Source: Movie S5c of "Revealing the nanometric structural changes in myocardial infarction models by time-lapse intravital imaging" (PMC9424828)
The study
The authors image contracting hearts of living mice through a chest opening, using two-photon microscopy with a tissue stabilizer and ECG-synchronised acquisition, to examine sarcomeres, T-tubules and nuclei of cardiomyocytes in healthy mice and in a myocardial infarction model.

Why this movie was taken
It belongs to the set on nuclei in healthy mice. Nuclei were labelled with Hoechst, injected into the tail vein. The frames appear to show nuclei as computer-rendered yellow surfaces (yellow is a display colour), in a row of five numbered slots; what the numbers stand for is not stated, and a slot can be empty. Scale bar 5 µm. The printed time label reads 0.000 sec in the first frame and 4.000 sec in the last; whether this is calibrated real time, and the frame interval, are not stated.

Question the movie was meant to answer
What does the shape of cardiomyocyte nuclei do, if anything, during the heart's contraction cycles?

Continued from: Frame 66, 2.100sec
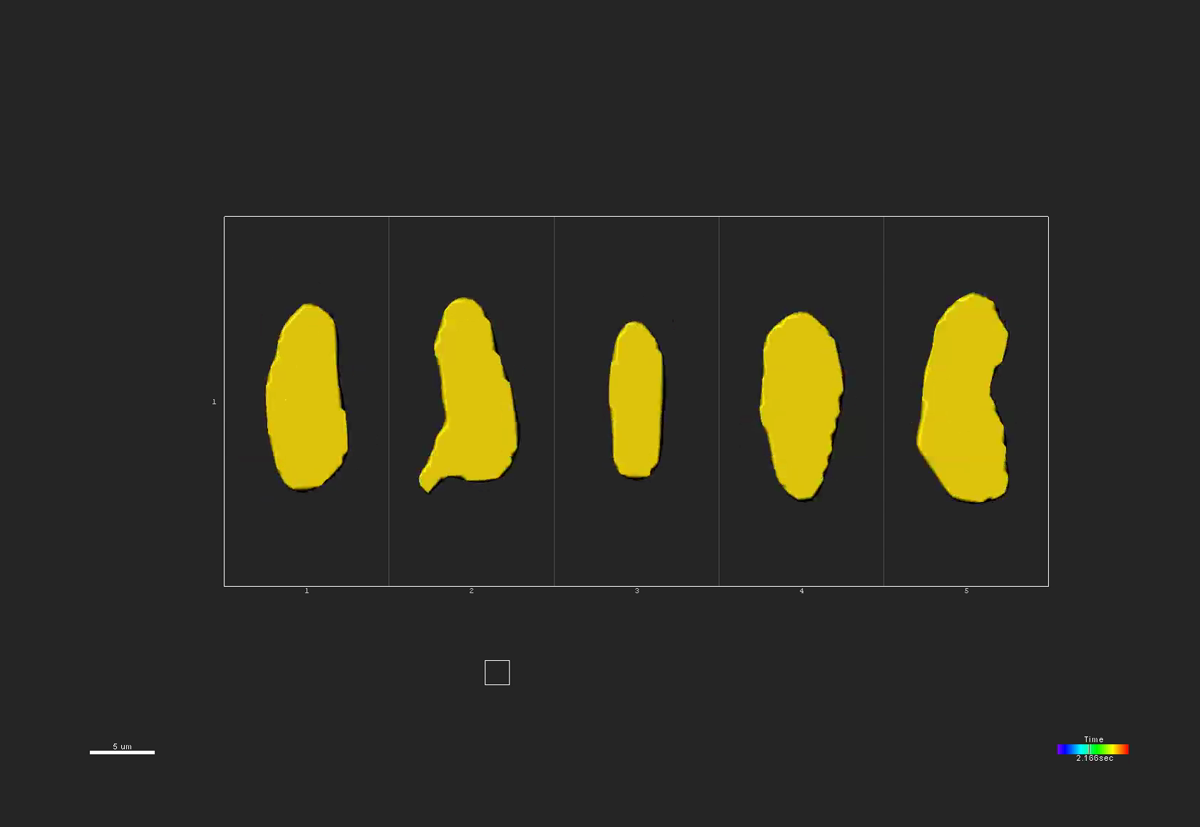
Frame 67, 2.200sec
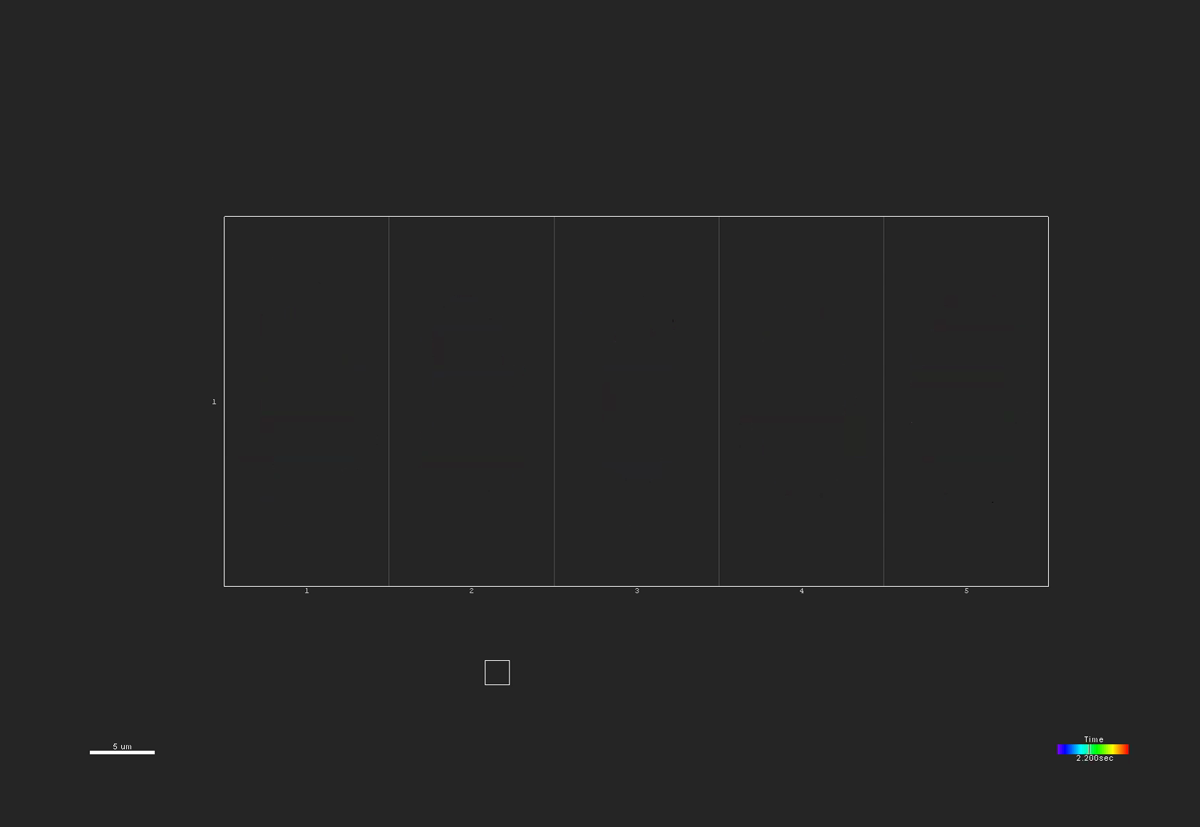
The nuclei cannot be followed at this moment: all five surfaces are present at 2.166 sec by the printed clock and absent one 33 ms step later, so the frame says nothing about strain. The nuclei themselves almost certainly persist, since no contraction could dissolve five nuclei or strip Hoechst from their DNA that fast.

Their simultaneous loss needs a shared cause. The companion recording shows all five in one field, and just before the loss the ventricular wall is already about 60 µm from its usual position for this phase of the cycle. The blank falls at the step when the nuclei normally broaden, so an ordinary heartbeat movement is probably added to the unusual shift. Such a displacement could carry nuclei out of the optical section or out of the scanned field, or simply take them farther than the surface fitting and tracking can follow.

All sixteen earlier broadenings passed without a gap, so the heartbeat alone does not cause it. The useful test is whether the same shapes return, which would support intact nuclei coming back into view.

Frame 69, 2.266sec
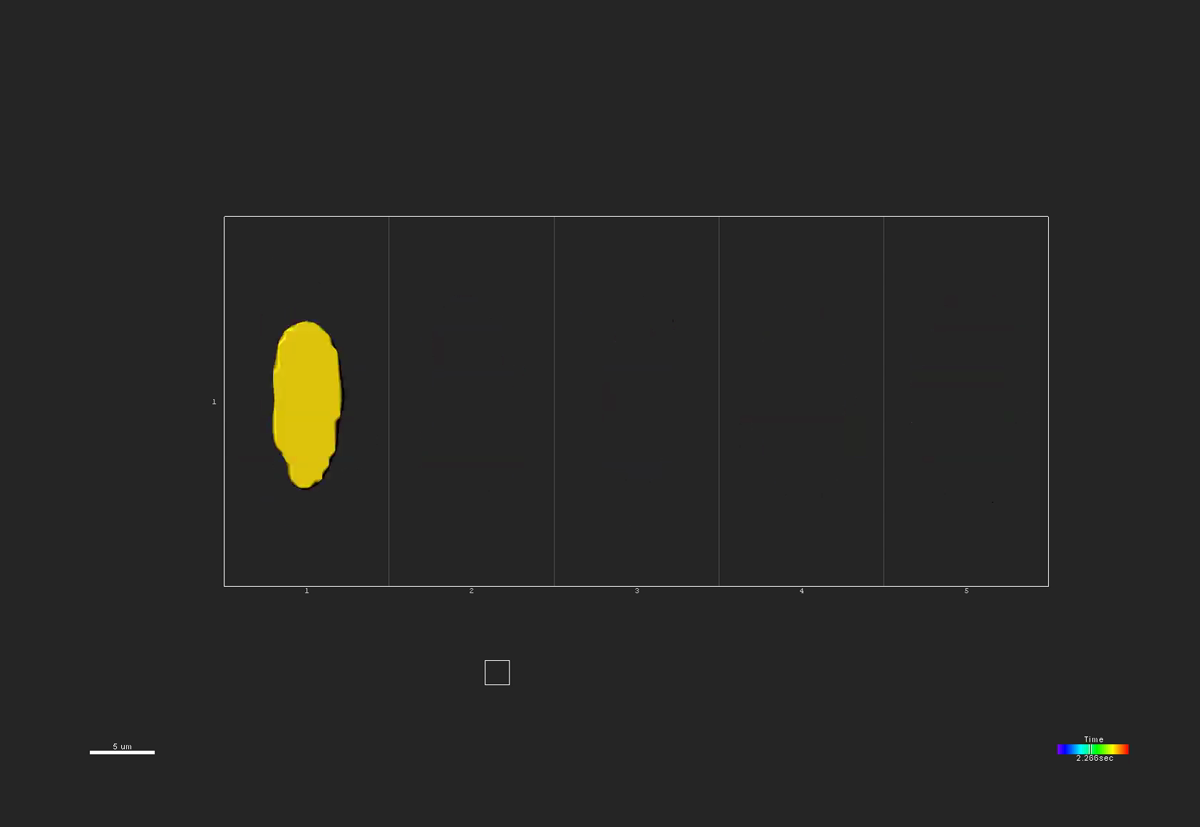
One nucleus is outlined again with an ordinary elongated form, about 13 by 5 µm and tapered at one end, after two blank steps. The companion recording places it where the first nucleus belongs relative to the tissue, so it is probably the same nucleus. Its length and width are close to that nucleus's earlier narrow state, so whatever hid it left no obvious lasting strain.

The other four surfaces are still missing, but their DNA need not be. In the companion recording, Hoechst-stained nuclei fill the field at 2.233 sec, when no surface is drawn at all, and at 2.266 sec unoutlined nuclei occupy the places expected for the second and fifth. That fits a failure to detect or follow them better than loss of the nuclei from view, although a changed optical section may contribute for the rest. The wall is still displaced, by about 80 µm from its usual position at this phase, which probably explains why tracking broke. With one nucleus, coordinated strain cannot be judged.

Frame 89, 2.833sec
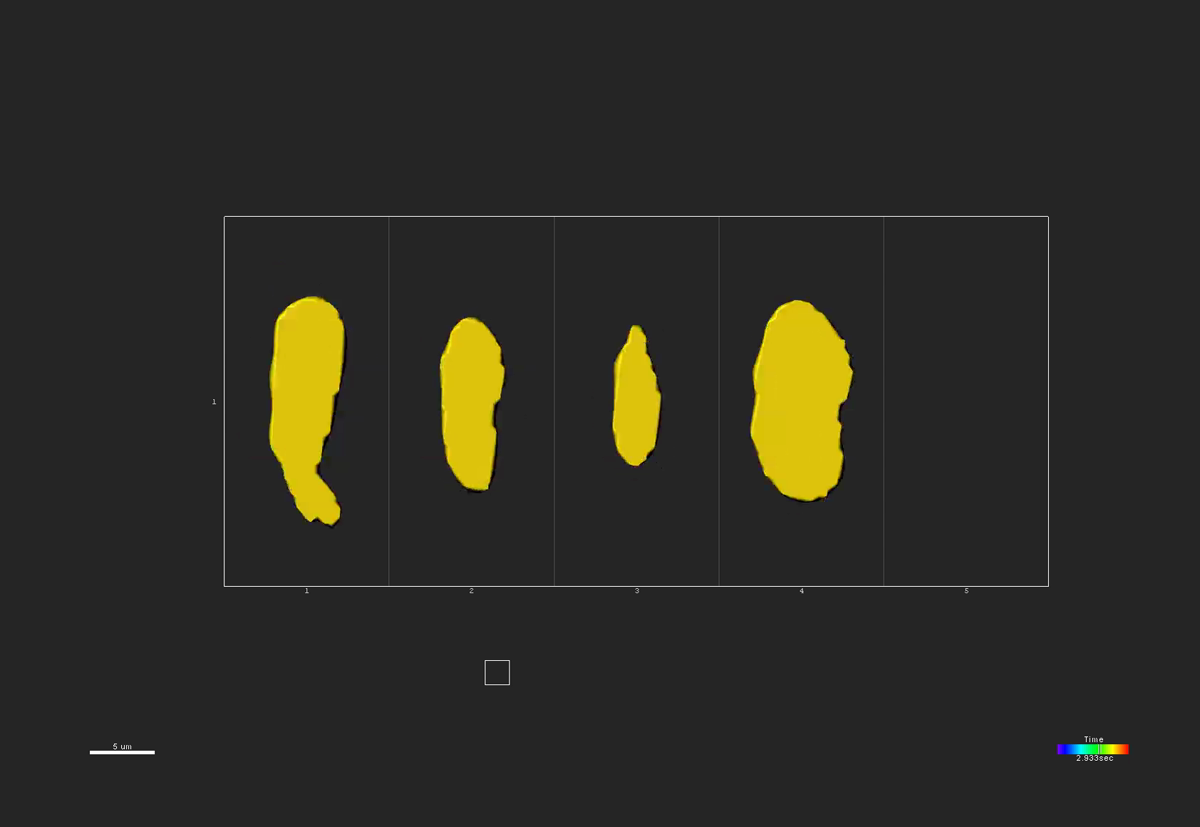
Four nuclei are outlined again from 2.366 sec by the printed clock, as the displaced wall moves back, and they soon resume a fixed sequence of apparent shapes about every 133 ms. The first is tailed at 2.799 sec, extended at 2.833, rounded at 2.866, narrow at 2.899 and tailed again at 2.933, matching the order seen from 0 to 0.133 sec. If the clock is real time, that is about 450 beats per minute, plausible for a mouse heart. The rhythm keeps the same place in the frame count as before the gap, so the disturbance did not visibly reset it.

The second nucleus widens from about 4.6 to 8 µm without shortening. In the companion recording, the distance from the first nucleus to the broad one grows at the same step from about 68 to 110 µm across the fibres but not along them, so tissue and nuclei are stretched together in the image, most likely by wall motion during the scan. The second returns to about 13.3 by 4.9 µm, so no lasting strain is evident. Slot four now holds the former fifth, which notches at the broadening phase as before. The former fourth is the missing one, yet Hoechst-stained DNA remains at its expected place, so it is undetected rather than lost.

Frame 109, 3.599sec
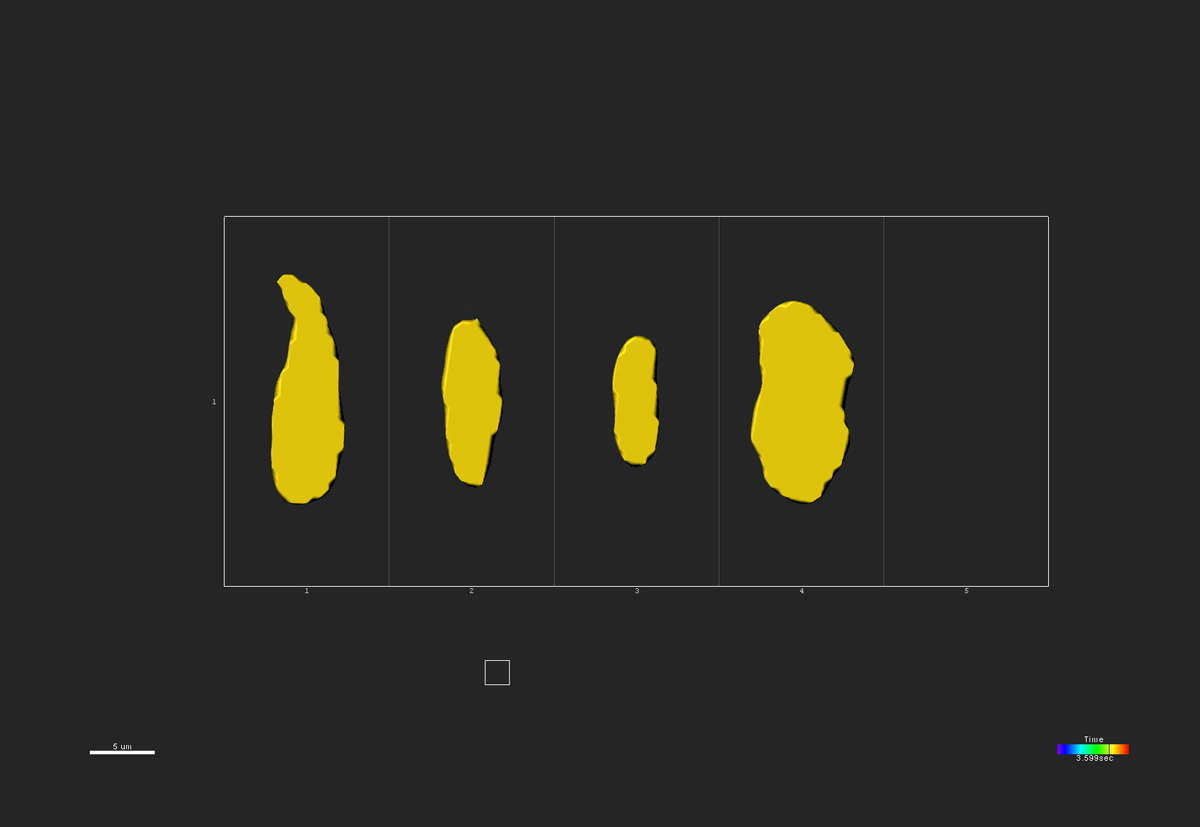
The nuclei return to nearly the same form at the same phase about five cycles later, so repeated loading leaves no clear lasting strain. By the printed clock, from 2.933 to 3.599 sec, the second goes from 13.3 by 4.9 to 12.8 by 4.6 µm, and the broad fourth stays near 15.5 by 8 µm. The third is about 1 µm shorter, within its swing during one cycle.

The broadening itself is weakening. The first nucleus reaches about 11.4 µm wide at 2.999 sec but only 9.7 µm at 3.533, and in the companion recording the stretched distance across the fibres falls from about 106 to 92 µm between 3.0 and 3.4 sec. The beat is probably slipping slowly against the frame timing, so each frame catches a slightly different moment of wall motion. The second and third still nearly double in width near 3.533 sec without shortening. The fourth loses area, then shrinks to a waisted fragment before recovering one step later; motion and unreliable fitting explain such opposite changes better than uniform squeezing. The third's surface breaks into a lattice at 3.233 sec and is whole again one step later, another failed fit.

The first's extension is at the other end of its slot, but not of the nucleus, as the companion recording shows. The missing nucleus keeps its Hoechst signal there, so failed detection fits better than drift.

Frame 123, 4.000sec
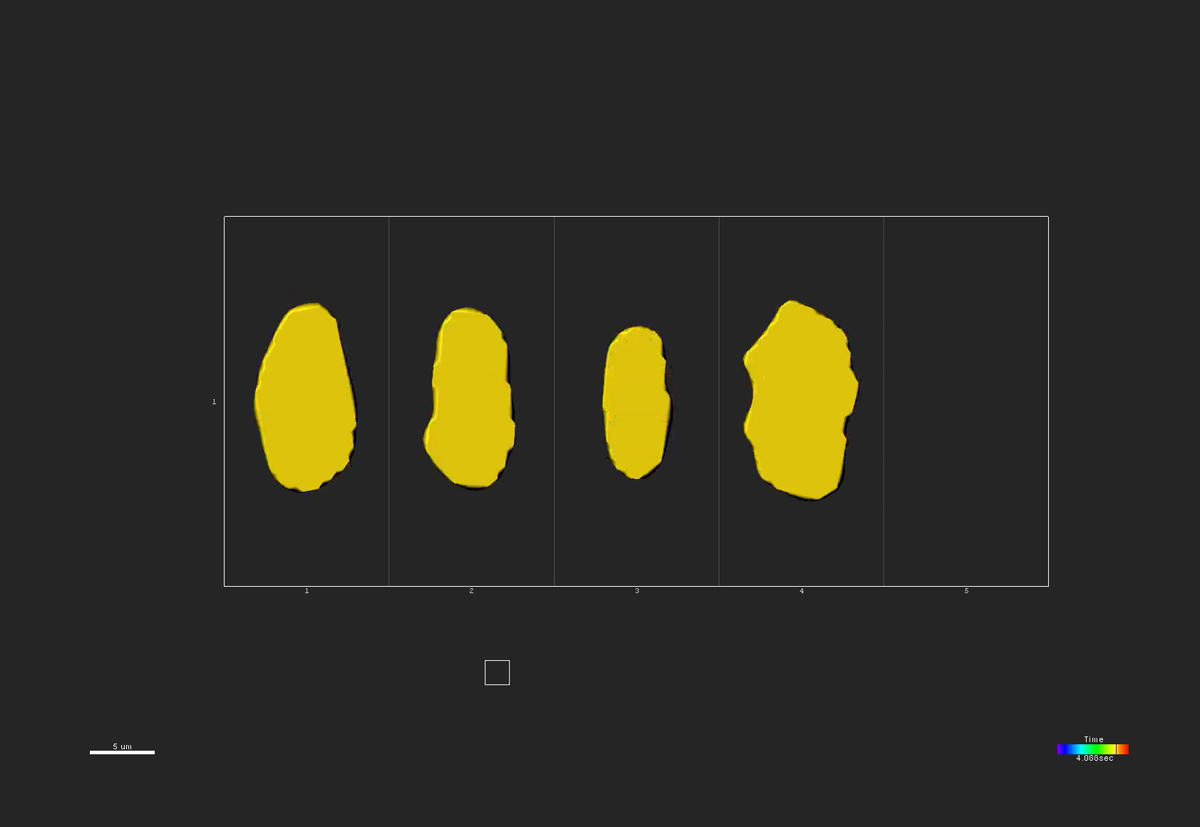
The nuclei are at the broadening phase of another cycle and closely match their form one cycle earlier, so whatever reshapes them follows the repeating motion and is reversible. By the printed clock, from 3.933 to 4.066 sec, the second nucleus narrows from about 7.2 to 4.3 µm wide, then returns to 7, and the third goes from 5.2 to 3.6 and back; peak lengths agree within about 0.7 µm.

The excursion keeps shrinking, however. The first reaches only 7.8 µm wide now, against 9.2 µm at 3.666 sec and 11–12 µm in the early cycles. The nuclei are unlikely to have stiffened within a second or two. In the companion recording, the distance across the fibres from the first nucleus to the broad one at this phase falls in parallel, from about 83 to 75 µm, so the change more likely reflects a beat drifting against the frame timing. At constant volume, the second's latest gain in width and length would also require its depth to fall by over a third, so stretch or smear during the scan, with some change of optical section, remains likelier than such flattening; smaller true strain could be hidden.

The third becomes a spiky lattice at 4.033 sec and a smooth ellipse 33 ms later, which fits failed surface fitting, not chromatin breakup. The fourth slightly widens here rather than losing area. The missing nucleus remains undetected.

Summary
In a beating ventricle, calcium shortens the sarcomeres and the cytoskeleton can pass that force to the nucleus, where lamina and chromatin resist it. Five Hoechst-stained nuclei, presumably mostly of cardiomyocytes, begin about 11–15 µm long, apart from a probable merged extension on the first. The companion recording of the same field shows them lying along the fibres. By the printed clock their outlines repeat every four frames, about 133 ms, or near 450 beats per minute if the time is real. They broaden at 0.066 sec, narrow by 0.099 sec, and do so in every cycle up to 2.066 sec. The wall is then displaced by roughly 50–80 µm for about 0.4 s: the fifth shrinks to a fragment, all surfaces vanish at 2.200 and 2.233 sec, one is back at 2.266 and four from 2.366 sec. Hoechst-stained nuclei stay visible in the companion recording meanwhile, and the former fourth, never outlined again, keeps its DNA signal. From about 2.9 sec the broadening fades, from 11–12 µm on the first to 6–7 µm after 4.4 sec. Sizes at matching phases before the gap show no clear lasting strain.

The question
Partly. The apparent shape of the nuclei changes cyclically and reversibly: the second widens from roughly 4.5 to 7–8 µm and narrows again while hardly changing length. The movie does not show that contraction squeezes the nuclei. At the broad step, the distance between nuclei in the companion recording also grows about 1.5–1.8-fold across the fibres and hardly at all along them. Most of the broadening is therefore probably image stretch from wall motion during the scan, not a nuclear response. In isolated cardiomyocytes, nuclear length falls by about 7% in systole (PMC11212868), about 0.9 µm here, which is close to the scatter of these outlines. A real strain of that size could be present and missed. Merged signals, surface failures (3.233 and 4.033 sec among others) and the absence of a sarcomere or ECG trace in these recordings prevent a clear answer. The shared nuclei and shared gap tie this file to the healthy-heart set.

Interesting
First, the upper three nuclei widen about 1.6–2-fold while the distances between them grow about 1.5–1.7-fold. The small excess could be smear, a changed optical section, or real flattening as the wall thickens. I am confident that the stretch is shared, not about the excess. Faster imaging, or turning the scan by 90 degrees, would show whether the broadening follows the scan or the fibres; blocking contraction would test the rest.

Second, the broadening is steady for two seconds and fades after the displacement. A beat slipping slowly against a fixed frame rate would do this, and ECG-locked frames should not. I am fairly confident that the phase slips; raw timestamps and the ECG would settle it, and show whether the displacement was a breath, a movement or an irregular beat.

Third, the fifth mainly notches and fragments while the others widen. Failed fitting, depth, cell type or nuclear stiffness could explain it. Confidence in stiffness is low. A cardiomyocyte nuclear marker such as PCM1, depth measurements and lamin A/C perturbation could test it.

